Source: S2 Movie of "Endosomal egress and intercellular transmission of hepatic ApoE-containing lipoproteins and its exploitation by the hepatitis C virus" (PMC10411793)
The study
The authors attach fluorescent tags to apolipoprotein E (ApoE), a component of lipoproteins made by hepatocytes, and use live imaging and electron microscopy to study how it moves through and leaves the cell, and how hepatitis C virus relates to this.

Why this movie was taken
It tests the role of microtubules in uninfected cells. Human hepatoma Huh7-Lunet cells, with their own ApoE knocked down, stably express ApoE tagged with mTurquoise2 (shown green) and also express CD63 tagged with mCherry (shown red). CD63 is a marker of intraluminal vesicles and late endosomes; some CD63 is also at the plasma membrane. Yellow means green and red overlap in the image. Left panel: mock-treated. Right panel: treated with 80 µM colchicine for 1 h to depolymerise microtubules. Live spinning-disk confocal imaging, one frame every 3.28 s for 118.08 s (37 frames), clock printed at upper left. Scale bar 10 µm.

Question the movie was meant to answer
How do the ApoE and CD63 signals behave over about two minutes, where are they in the cell, and does either differ between mock and colchicine treatment?

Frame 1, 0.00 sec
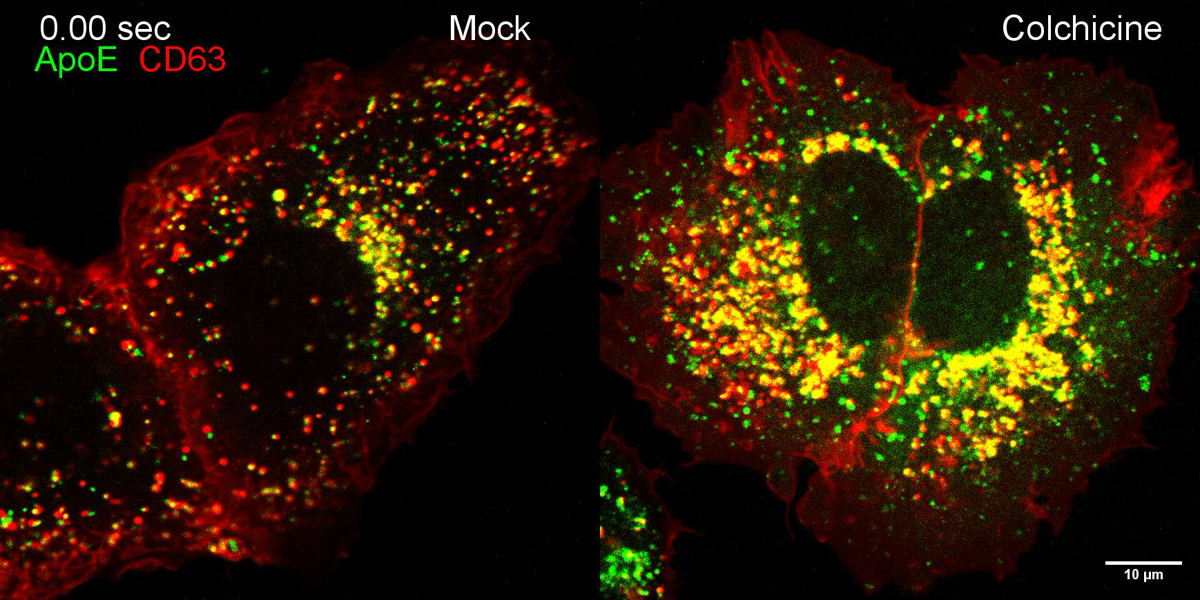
These hepatoma cells make ApoE in the ER, pass it through the Golgi and secrete it on lipoproteins; the tagged ApoE here replaces the knocked-down native protein. CD63 marks late endosomes and their intraluminal vesicles, which can fuse with lysosomes or with the plasma membrane, releasing exosomes. In other cells, kinesins and dynein carry both secretory carriers and late endosomes along microtubules. Colchicine binds tubulin and depolymerises those tracks, so the movie asks whether ApoE and CD63 compartments depend on them to move and spread.

In the mock cells, CD63 endosomes and ApoE puncta are spread from the nucleus to the periphery, with a double-positive cluster beside one nucleus. Many puncta carry both markers, while others sit as adjacent, offset pairs: either touching compartments or one organelle that moved between channel exposures. CD63 also outlines the cell edges and the contact between neighbours.

After an hour in colchicine, double-positive compartments crowd around the two nuclei, leaving the outer cytoplasm mostly to sparse, ApoE-dominant puncta. This suggests that endosomes have lost their outward distribution, though cell-to-cell variation could contribute, since these are different cells with no pre-treatment view. Motility cannot be judged from one frame.

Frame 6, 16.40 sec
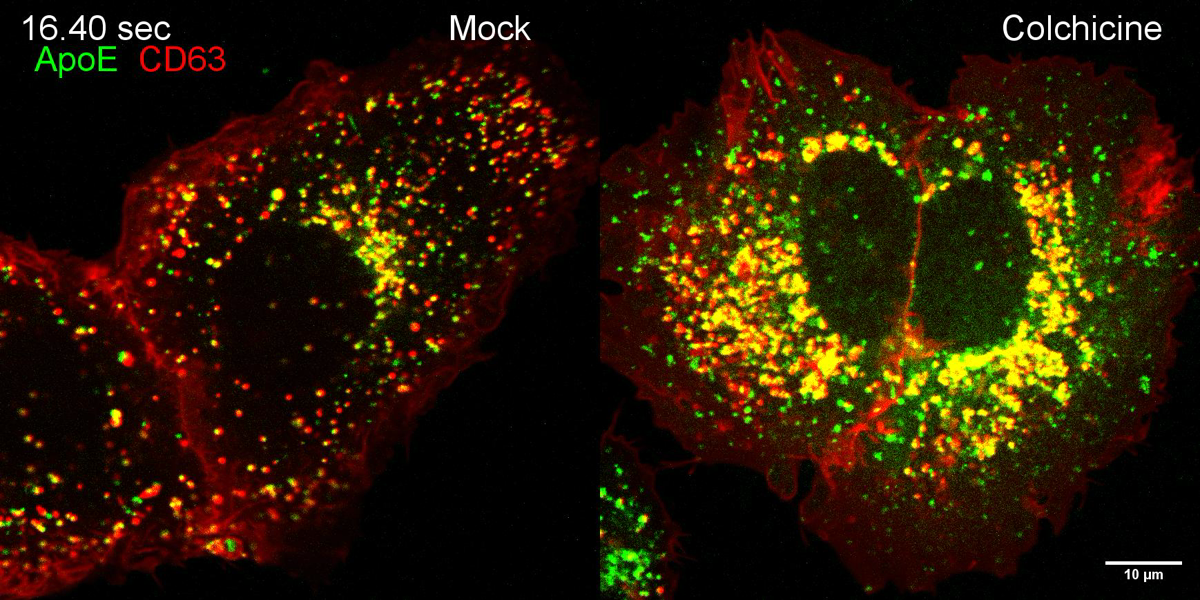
In the mock cells, intact microtubules are probably supporting active but uneven transport: many small ApoE and CD63 puncta change position within one or two 3.28 s frames, while others hold still, including a large double-positive compartment in the left neighbour and most of the cluster beside the nucleus. The CD63-dominant group at the far edge of the right-hand cell also stays largely in place. The overall distribution is unchanged, so the traffic shows no net flow outward or inward.

Near the cell contact, a large double-positive endosome travels about 3 µm toward the contact and back within 10 to 15 s. Its ApoE appears on changing sides because it usually lies about halfway to where CD63 is found next, as expected if ApoE is imaged shortly after CD63. One organelle carrying both markers back and forth explains these reversals better than cargo entering or leaving.

In colchicine, the perinuclear double-positive masses keep nearly the same outlines, and many peripheral ApoE puncta stay close to where they started, with only small local shifts. This supports loss of long-range, track-based movement for both markers, with diffusion or actin-driven motion probably accounting for the remaining jitter.

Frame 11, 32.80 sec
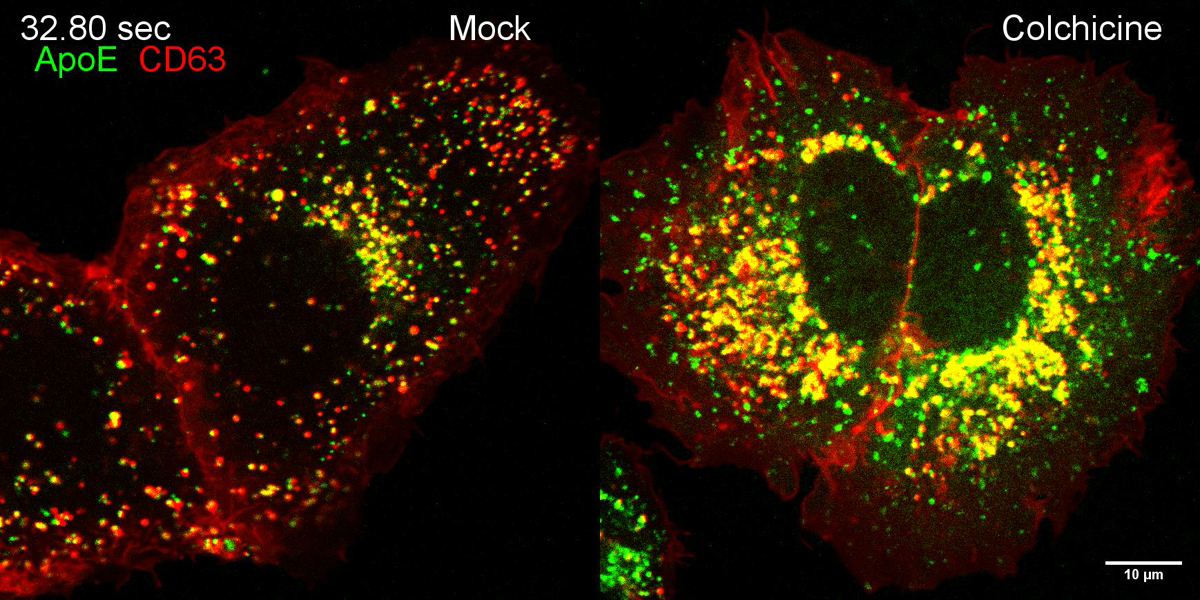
In the mock cells, ApoE and CD63 compartments keep shuttling locally in changing directions, as expected when opposing motors pull on them, though motors are not visible here. The large double-positive endosome near the cell contact now stays within roughly 1 to 2 µm while ApoE and CD63 repeatedly overlap, separate and change sides. The nearly stationary double-positive compartment keeps its overlap, and elsewhere ApoE again tends to lie on the way to the next CD63 position, so motion between channel exposures explains many offsets; linked but separate compartments remain possible.

Beside the contact, two or three double-positive puncta have sat in a short row since about 13 s and are still there at 32.80 s. The row is longest at about 26 s, when further CD63-rich puncta extend it into the right-hand cell; one frame later these outer puncta have moved elsewhere. Some vesicles are therefore parked while others pass, perhaps on a shared track. This does not show secretion.

In colchicine, the perinuclear masses and most peripheral ApoE puncta hold their places, with slight jitter. Neither marker redistributes outward, strengthening the case that long-range movement of both needs microtubules.

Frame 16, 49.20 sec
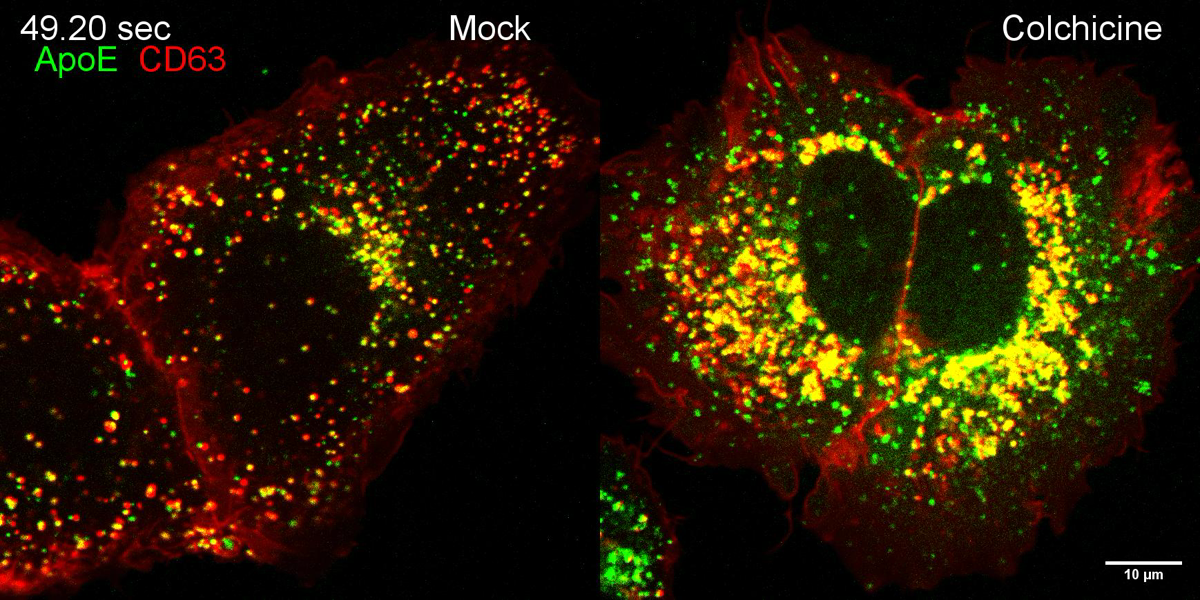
In the mock cells, double-positive compartments are partly clusters of separable organelles. The nearly stationary body in the left neighbour, which I treated as one compartment, consists of a small ApoE-bright upper body and a larger, CD63-rich lower body in contact, with a fainter bit at the lower side. By 45.92 to 49.20 s a gap opens between the two. Both keep ApoE and CD63, so this could be two docked late endosomes drifting apart or one dividing; it is not a sorting of the two markers.

Closer to the cell contact, the restless endosome leaves its neighbourhood after 42.64 s and moves about 1.6 µm along the contact by 49.20 s. ApoE stretches out on its leading side at 45.92 and 49.20 s and lies where CD63 arrives next, which fits one double-positive organelle moving during and between exposures. A short tubule cannot be excluded, but ApoE transfer or release is not shown.

In colchicine, the perinuclear masses and most peripheral ApoE puncta still only jitter, so the contrast in mobility persists without any visible recovery of outward spread.

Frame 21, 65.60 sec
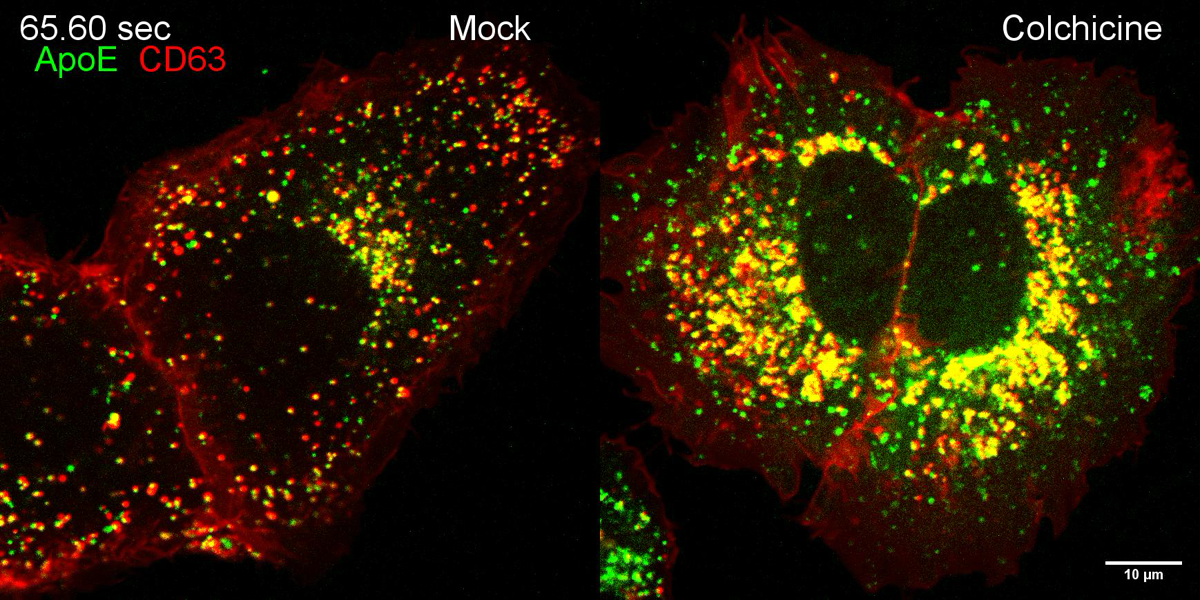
In the mock cells, ApoE and CD63 travel together. The double-positive endosome near the cell contact continues in the same direction until about 55.76 s, having covered about 3 µm in 13 s since 42.64 s, with ApoE on its path at every step; it then pauses to about 65 s. In Huh7.5 cells, HCV core, which mostly travels with ApoE, makes microtubule runs of about 2.5 µm that nocodazole suppresses (PMC3252379), so a microtubule run is the likely explanation here.

Contacts between late endosomes look reversible. The two double-positive bodies in the left neighbour, separated by a gap at 49.20 s, touch again by about 55 s and stay together to 65.60 s, which favours tethered or repeatedly colliding organelles over division; fusion is not shown. Across the contact, a large CD63-rich endosome shifts little while an ApoE-rich body beside it changes position, so endosomes also differ in how much ApoE they hold.

In colchicine, the perinuclear masses and outer ApoE puncta still only jitter. A peripheral CD63 patch, probably a membrane fold, changes shape only gradually.

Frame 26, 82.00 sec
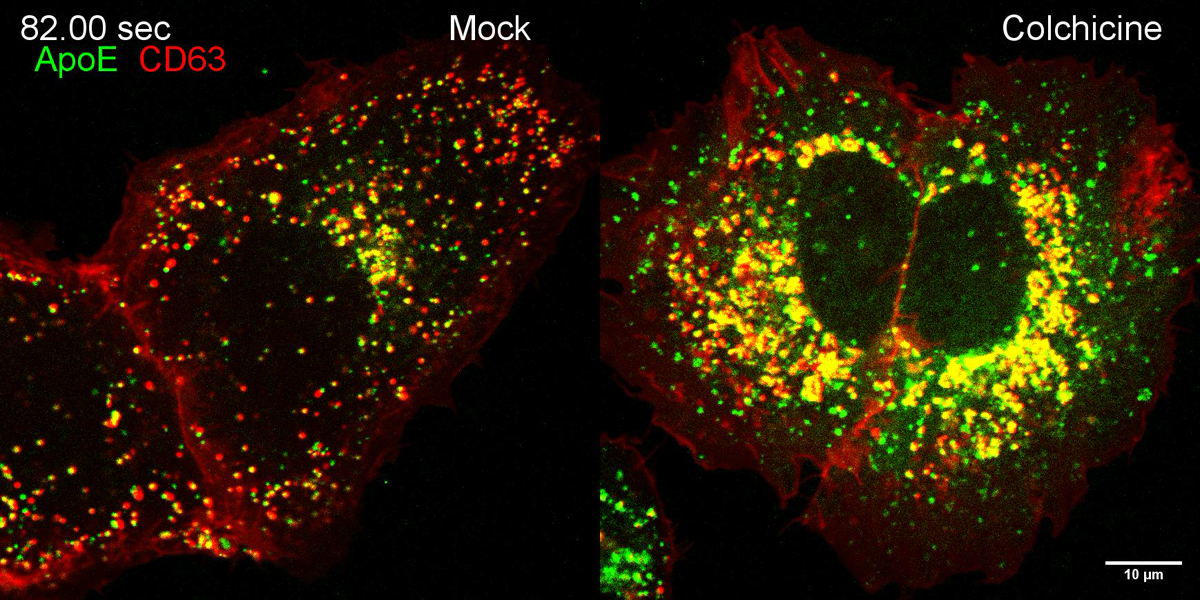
In the mock cells, late endosomes alternate between near-rest and quick displacement, and they can reverse, as expected when opposing motors engage tracks intermittently. The double-positive endosome in the left neighbour leaves its pause, moves about 3 µm deeper into the cell between 65.60 and 72.16 s, rests, then goes back about 2.4 µm in the single step to 78.72 s. ApoE lies between its successive CD63 positions on both legs, so both markers seem to ride one carrier in both directions. Near the upper edge of the right-hand cell, a large CD63-rich endosome jumps about 2 µm between 78.72 and 82.00 s. The touching double-positive pair stays together, which supports tethering.

Beside the contact, two double-positive puncta have held nearly the same places since before 50 s, and by 82.00 s a smaller one has joined their row. They are mostly parked vesicles, so the row is not evidence of a procession along a track.

In colchicine, perinuclear masses and outer ApoE puncta still barely shift. The peripheral CD63 patch keeps its streaky form with gradual changes, so the membrane is probably not frozen while organelle transport is impaired.

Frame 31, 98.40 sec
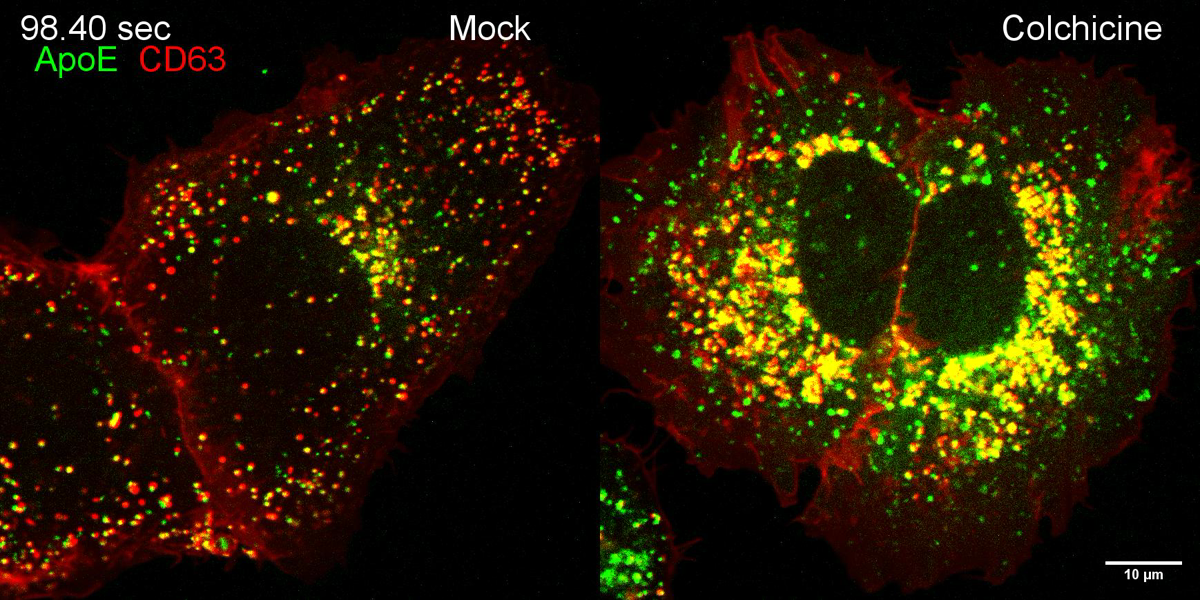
In the mock cells, late endosomes sharing the same cytoplasm move very differently, which suggests that motor engagement is decided organelle by organelle. From about 88 s two large CD63-rich endosomes just inside the right-hand cell barely shift, while smaller ApoE and CD63 puncta around them rearrange within single frames. The row at the cell contact stays parked to 95.12 s, then at 98.40 s its members are displaced, with ApoE and CD63 offset, so vesicles at rest for tens of seconds can start moving abruptly.

In the left neighbour, the touching double-positive pair persists. An elongated ApoE/CD63 endosome between it and the contact at 88.56 s moves about 2.4 µm to lie beside the pair by 91.84 s, with ApoE ahead of CD63 on its path, and lingers there. At 98.40 s its CD63 is still beside the pair while the nearest ApoE lies more than 1 µm toward the contact, probably because it began to leave between the two exposures. Neither fusion nor ApoE transfer is shown.

In colchicine, perinuclear masses and outer ApoE puncta still only jitter, while the peripheral CD63 fold keeps changing shape slowly.

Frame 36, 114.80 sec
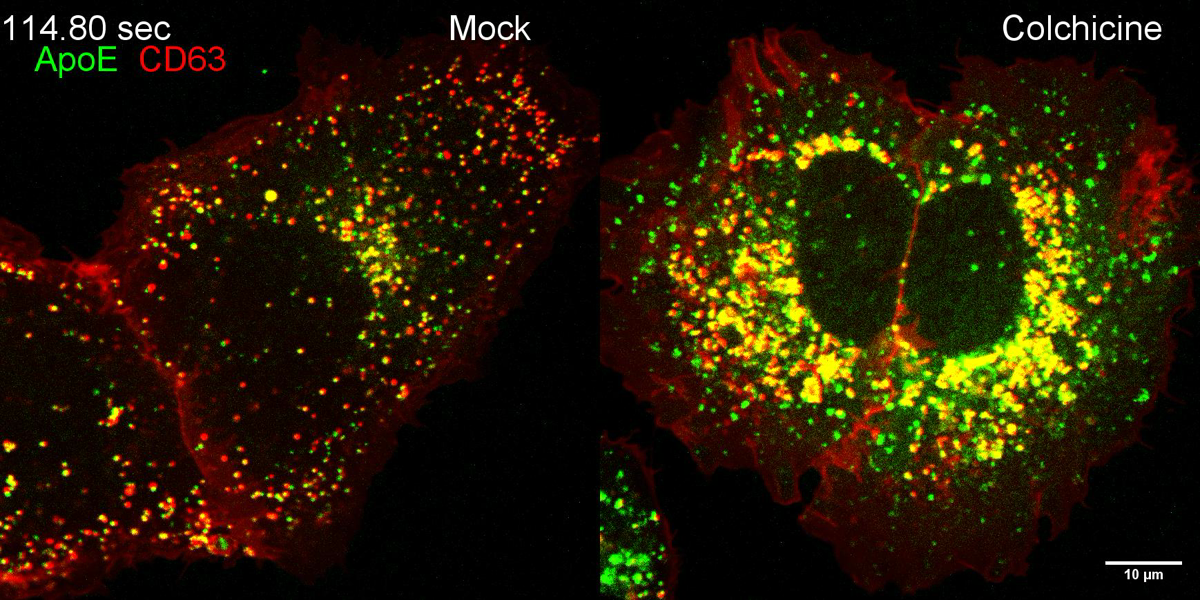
In the mock cells, late endosomes meet in small, changing clusters without visibly merging. In the left neighbour, the ApoE/CD63 endosome that had paused beside the double-positive pair moves about 2 µm toward the contact by 101.68 s, so its stay was a visit and not a fusion. The pair itself looks like a simple elongated body at 98.40 s, but from 108.24 s CD63-rich material shows at its lower end, with ApoE stronger at the upper end. The lower body was already CD63-rich when a gap separated the two at 49.20 s, so rotation exposing it again is the simplest reading; a small neighbouring punctum docking there may add to it. Around it, small puncta change neighbours between frames, while the two large CD63-rich endosomes across the contact and a bright double-positive compartment above the nucleus stay nearly in place. Local traffic continues without net redistribution.

In colchicine, the perinuclear double-positive masses and outer ApoE puncta keep their arrangement. Across nearly two minutes both markers share this loss of mobility and still overlap in many compartments, so microtubules seem more important for moving these compartments than for keeping ApoE and CD63 together, although dense, bright crowding can exaggerate overlap.

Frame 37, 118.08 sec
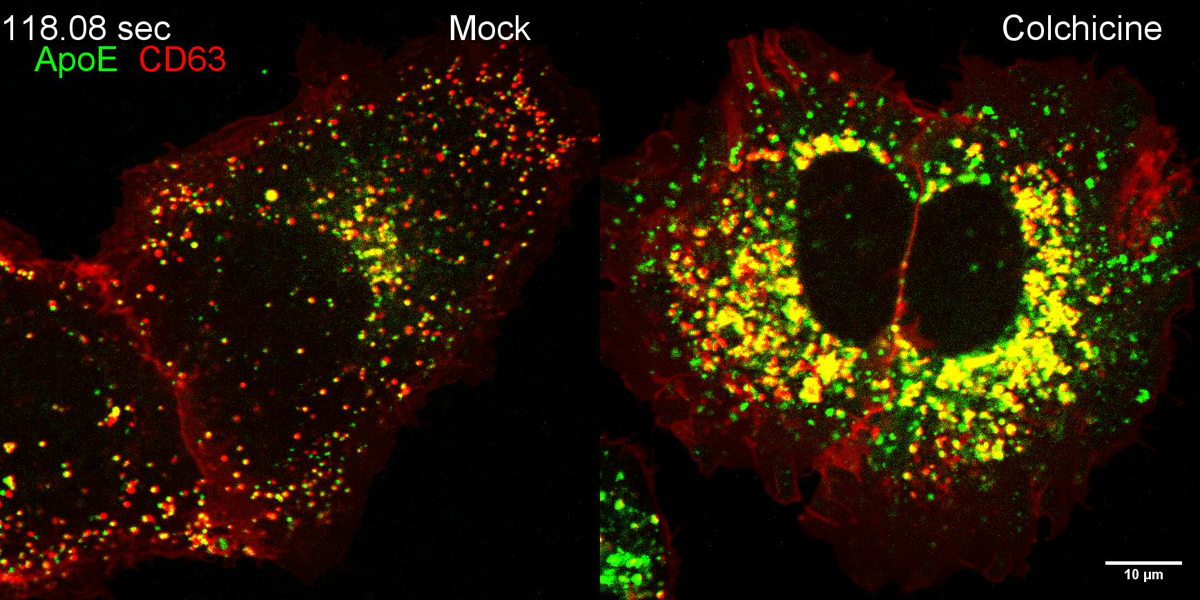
In colchicine, the ApoE and CD63 compartments end the movie still parked around the nuclei, with each perinuclear mass keeping almost the same outline over the last 3.28 s. ApoE haze drops over the nuclei and the outer cytoplasm together while bright puncta look brighter, a rescaling of image contrast rather than ApoE release or transport. CD63-rich rims on one side of ApoE are no proof of different cargo, because the two channels are displaced by a constant 0.2 µm or so; ApoE-dominant puncta away from the masses remain the better evidence that compartments differ.

In the mock cells, small puncta still change neighbours, while the left neighbour's irregular double-positive cluster and the bright compartment above the nucleus stay in place.

Over two minutes, ApoE and CD63 move together in the mock cells, in bursts of up to about 3 µm with pauses and reversals, but mostly jitter or creep in colchicine, supporting a shared dependence on microtubules. Secretion was not measured.

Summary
Hepatoma cells load ApoE into secretory carriers, while CD63 marks late endosomes and some plasma membrane. In other cells, kinesins and dynein move such compartments along microtubules. In the mock cells, double-positive and CD63-dominant compartments spread from a juxtanuclear cluster to the periphery from 0 s, and they moved in bursts. One double-positive endosome near the cell contact ran about 3 µm between 42.64 and 55.76 s, paused, moved about 3 µm again from 65.60 to 72.16 s and went back about 2.4 µm by 78.72 s, with ApoE and CD63 travelling together. Others barely moved. Contacts were reversible, as in a double-positive pair that was apart at 49.20 s and touching again by about 55 s. Overall distribution stayed much the same, so this traffic gave no obvious net flow.

After colchicine, double-positive compartments were already crowded around both nuclei at 0 s and kept nearly the same arrangement to 118.08 s, with slow creep. Outer ApoE puncta mostly jittered, while a CD63-rich membrane patch changed shape gradually.

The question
ApoE and CD63 overlap in many compartments in both treatments. About 90% of nearly still CD63 spots also carry ApoE in each; about 96% of nearly still ApoE spots carry CD63 in mock but about 76% in colchicine. Mobility differs clearly for both markers: frame-to-frame steps above 0.5 µm make up about 15% of links in mock and 3 to 5% in colchicine, and the colchicine pattern takes about 33 s to change as much as the mock pattern does in 3.28 s. The movie shows joint transport in mock: ApoE usually lies halfway between successive CD63 positions, as expected if it is imaged between them, so many offset pairs are single moving organelles. It answers only partly for location, because different cells are compared without a pre-treatment view, and for association, because crowding and bright signal inflate overlap. It does not measure ApoE secretion.

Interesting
1. ApoE content and mobility vary with position in the mock cell. Juxtanuclear compartments have about twice the ApoE-to-CD63 signal of a group near the far edge of the right-hand cell, which is CD63-dominant and hardly moves (median step about 0.1 µm) despite intact microtubules. These peripheral endosomes may be tethered, and may have degraded or released ApoE. Confidence is moderate. Per-organelle ratios with simultaneous two-channel imaging, LAMP1 or Rab7, and an actin marker could test this.

2. Colchicine-treated cells hold many ApoE-dominant, CD63-poor puncta away from the nuclei. These could be stranded secretory carriers or Golgi ministacks, since nocodazole turns the Golgi ribbon into separate stacks in other cells (PMC3605407). The puncta are clear; their identity is a guess. Golgi and ER-exit-site markers, with drug washout, would distinguish these.

3. The peripheral CD63 patch in colchicine reshapes slowly throughout the movie. It may be an actin-driven fold; in other cells, microtubule disassembly activates RhoA through GEF-H1 (PMC7399486). Confidence is moderate for remodelling, low for cause. An actin reporter with ROCK or Arp2/3 inhibition could test this, alongside matched mock cells.

